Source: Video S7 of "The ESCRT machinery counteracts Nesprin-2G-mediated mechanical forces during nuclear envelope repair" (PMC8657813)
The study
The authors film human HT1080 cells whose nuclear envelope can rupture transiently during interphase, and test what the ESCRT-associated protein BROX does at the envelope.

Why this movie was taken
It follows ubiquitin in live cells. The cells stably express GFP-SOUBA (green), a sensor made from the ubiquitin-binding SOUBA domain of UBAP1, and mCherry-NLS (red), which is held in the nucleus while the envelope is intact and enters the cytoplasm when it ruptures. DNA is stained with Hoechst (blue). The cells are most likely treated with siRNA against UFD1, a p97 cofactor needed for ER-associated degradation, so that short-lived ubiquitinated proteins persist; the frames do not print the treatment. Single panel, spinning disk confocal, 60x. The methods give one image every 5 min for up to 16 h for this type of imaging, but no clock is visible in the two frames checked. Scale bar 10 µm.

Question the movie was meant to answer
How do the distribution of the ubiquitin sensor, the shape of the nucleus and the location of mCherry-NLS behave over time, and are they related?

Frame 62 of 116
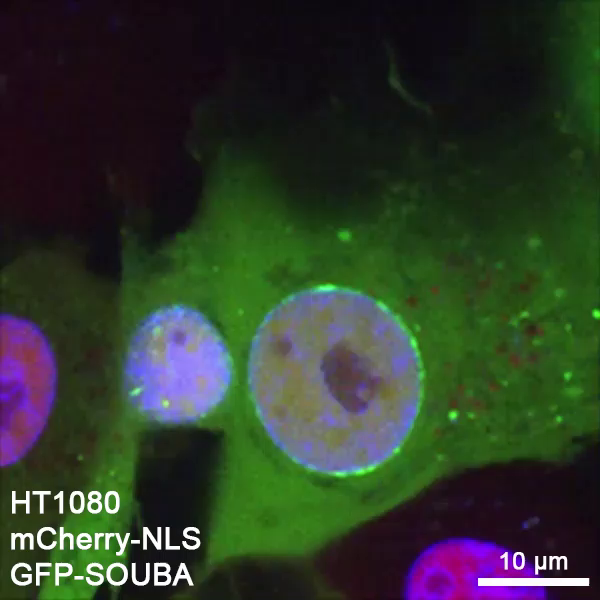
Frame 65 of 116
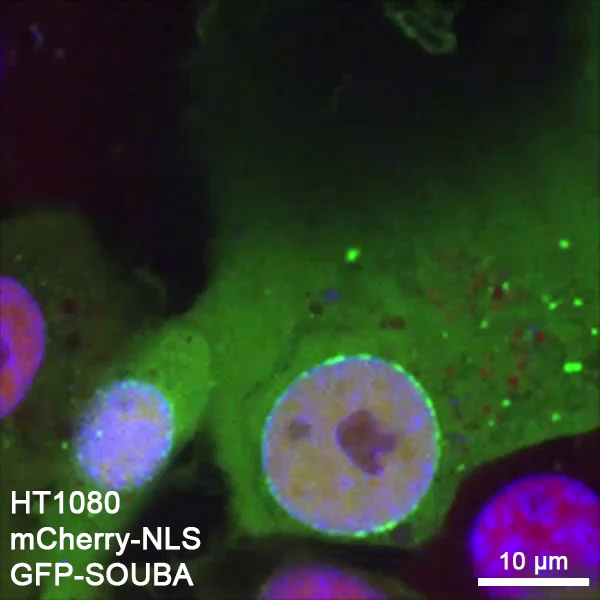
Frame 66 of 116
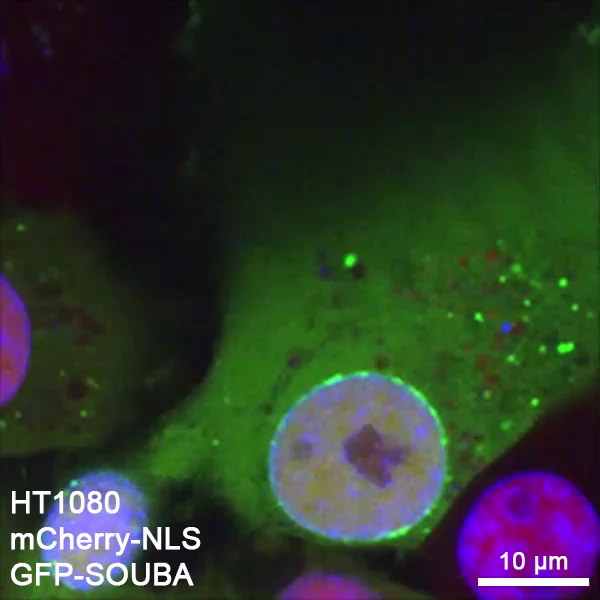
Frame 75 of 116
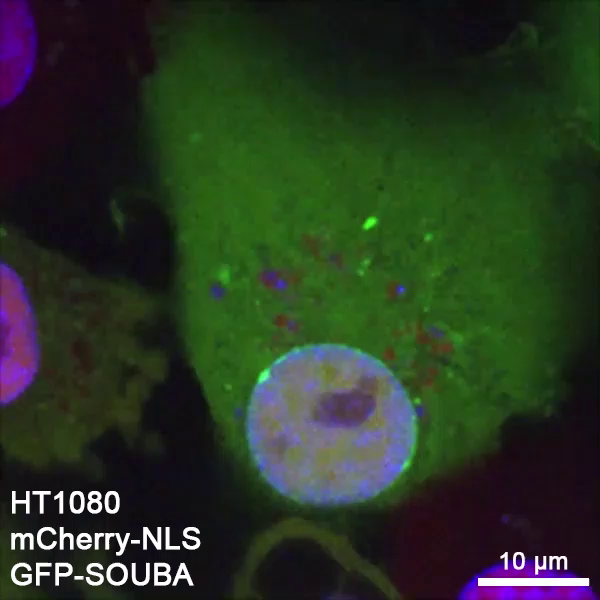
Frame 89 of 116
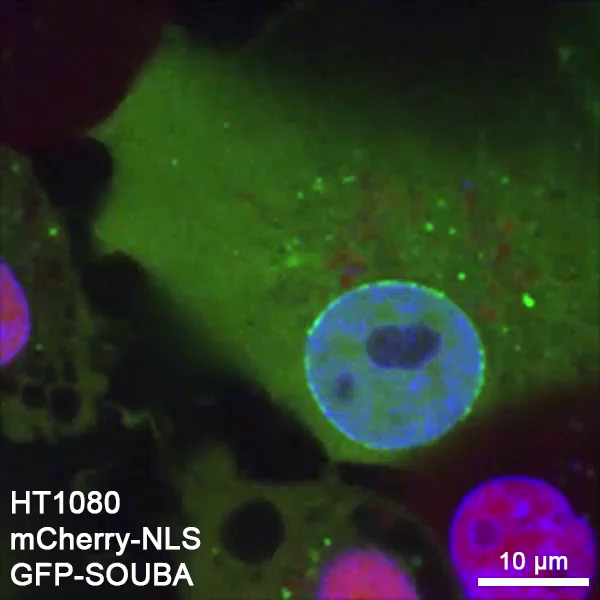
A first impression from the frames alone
MCherry-NLS drains slowly and never returns while the nucleus stays smooth, so import failure competes with rupture. Seen: most of the nuclear excess of mCherry-NLS leaves over about 5-8 frames (half-time near 12 min if frames are 5 min apart). There is no visible bleb, diameter barely changes, and neighbouring nuclei keep theirs. The first visible hernia comes about 24 frames later. Background from the study: a control rupture empties within one frame and refills. Established: a protein near the passive limit of nuclear pores stays nuclear only while import outpaces leakage, so stopped import alone can equalise it over minutes. Inference: the first failure may be import or pore function in an envelope loaded with ubiquitinated protein, with the physical tear a separate, later event. A tiny unsealed hole fits equally well.

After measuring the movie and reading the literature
A nucleus leaks slowly before visibly bursting
In the one cell filmed here with ubiquitin building up around its nucleus, a nuclear marker leaked out over about half an hour and never came back, two hours before any visible bulge of DNA; whether import failed or a small hole opened is not settled.

This is one cell and one event, and import was never measured directly; the cause is untested.

What is seen is solid. The movie follows a large HT1080 cell whose nuclear rim gathers the ubiquitin sensor. Nuclear mCherry holds steady, then from frame 75 falls in small steps to near its final level by frame 83, with a half-time of 2.4 frames, about 12 minutes. Stills of the same cell in Fig. 4E support 5 minutes per frame. DNA stain, nuclear GFP and neighbouring nuclei stay stable, so bleaching, focus and display scaling do not explain it. The marker stays out for the remaining 41 frames. The first DNA hernia appears at frames 99-100, two hours after onset.

Ordinary ruptures differ. All three measured in Video S1 (3 of 3: control, wild type, BROX knockout) lost roughly half their signal within one or two displayed frames and began to refill. Published averages agree. A few published traces fall over two frames, and a BROX-mutant nucleus is still empty at 20 minutes, so the contrast is one of degree.

Did import fail? I tested this with a two-compartment model. A hole with import intact would have to pair with import so slow that refilling took 62-180 minutes by half-time. Reduced import with unchanged leak implies 5-10 minutes, closer to control refilling of about 15 minutes; this held for all 12 combinations of volume ratio and colour bleed. The model uses display values and borrows recovery from other cells. It also needs import cut to about a fifth to two fifths rather than stopped, unless the residual ratio is passive. It cannot tell a primary import failure from a hole that collapsed the Ran gradient.

Several measurements lean towards mechanical injury or stay neutral. The nucleus was flattened at frames 68-72 and rounded as the loss began; rim ubiquitin signal dipped beforehand, perhaps from focus. No new rim focus appeared at onset, but SOUBA is not a rupture marker. A DNA-positive speck touching the rim at frame 76 is a GFP-dark moving vesicle. Cytoplasmic gain was too small to balance the loss.

The source paper shows this cell as a rupture, defines rupture as an abrupt drop, and does not plot mCherry for ubiquitin-positive cells. Earlier work already suggests raised permeability or reduced import in rupture-prone nuclei, and leakage before breakdown in apoptosis. What remains new is the sequence and timing in this single cell. I judge it a real, unremarked new case of a known kind, with the import reading at 38%.

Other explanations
1. Small or plugged hole that also disables import (about 30%, included in the 70% above in part). For: flattening at frames 68-72, later hernia, and SOUBA-positive cells are the ones scored with NERDI (about 70%, Fig. S4I). Against: no new rim focus at frames 75-76. The bright SOUBA spot near 225 degrees is already there from about frame 70; a later BAF or BROX-type focus is not assayed. SOUBA is not a proven rupture marker, so this null is weak. A blue speck abuts the rim at frame 76 but is GFP-dark and mobile. A hole out of plane would be missed.
2. Hole with normal import (about 15%). Against: the rate test.
3. Cell death with pore cleavage (a sub-form of barrier failure). For: nuclear area shrinks from about 38,000 to 16,000 px and never recovers; known biology. Against: cell stays spread for 3.4 h with no fragmentation. No marker.
4. Reporter degradation or NLS loss (about 5-7%): not excluded, because cytoplasmic gain is too small.
5. Imaging artefact (about 3%): other channels and neighbours are stable.

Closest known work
Nearest, opened: PMC4962089. Quantifies spontaneous ruptures with an NLS reporter in lamin A/C-deficient cells. It already proposes that slow recovery reflects simultaneous leakage, generally increased nuclear permeability or reduced import/pores. Same: barrier or import weakness mixed into events counted as ruptures. Differs: concerns the recovery phase, no ubiquitin; I found no slow multi-frame loss followed by a late hernia in the passages read.
PMC7184752, opened, review: leakiness before breakdown in apoptosis, by pore cleavage or caspase-independent, with Ran and importins redistributed, and also Bax-dependent nuclear bubbles that rupture. Differs: dying cells, mainly inward permeability.
PMC9100061, opened: ubiquitin in nuclear-envelope blebs with defective pore assembly in Torsin-deficient cells. Against a UFD1 link: Ufd1/Npl4 depletion slightly reduces that ubiquitin.
PMC8657813 (source), opened: same cell, called rupture.
PMC5114580, abstract only: prelamin A disturbs NUP153 and Ran, impairing 53BP1 import.
Left as new: the timing in one cell of slow drain, no return, and hernia about 2 h later after rim ubiquitin accumulation.

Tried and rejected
Bleaching, focus and rescaling: rejected from stable Hoechst, GFP and neighbours. Visible micro-hernia: the specks at frames 72-76 are GFP-dark and mobile, unlike the later hernia. New rim focus at onset: none at frames 75-76 by angular SOUBA profile; the maximum is saturated and the max/median rise at 74-75 comes from the falling median. GFP-SOUBA as a second permeability probe: uninformative (ratio 1.21 before, 1.22 after). Cytoplasmic mass balance: too small and noisy. Searches on NLS leak under import block and on proteotoxic import failure gave nothing directly usable.

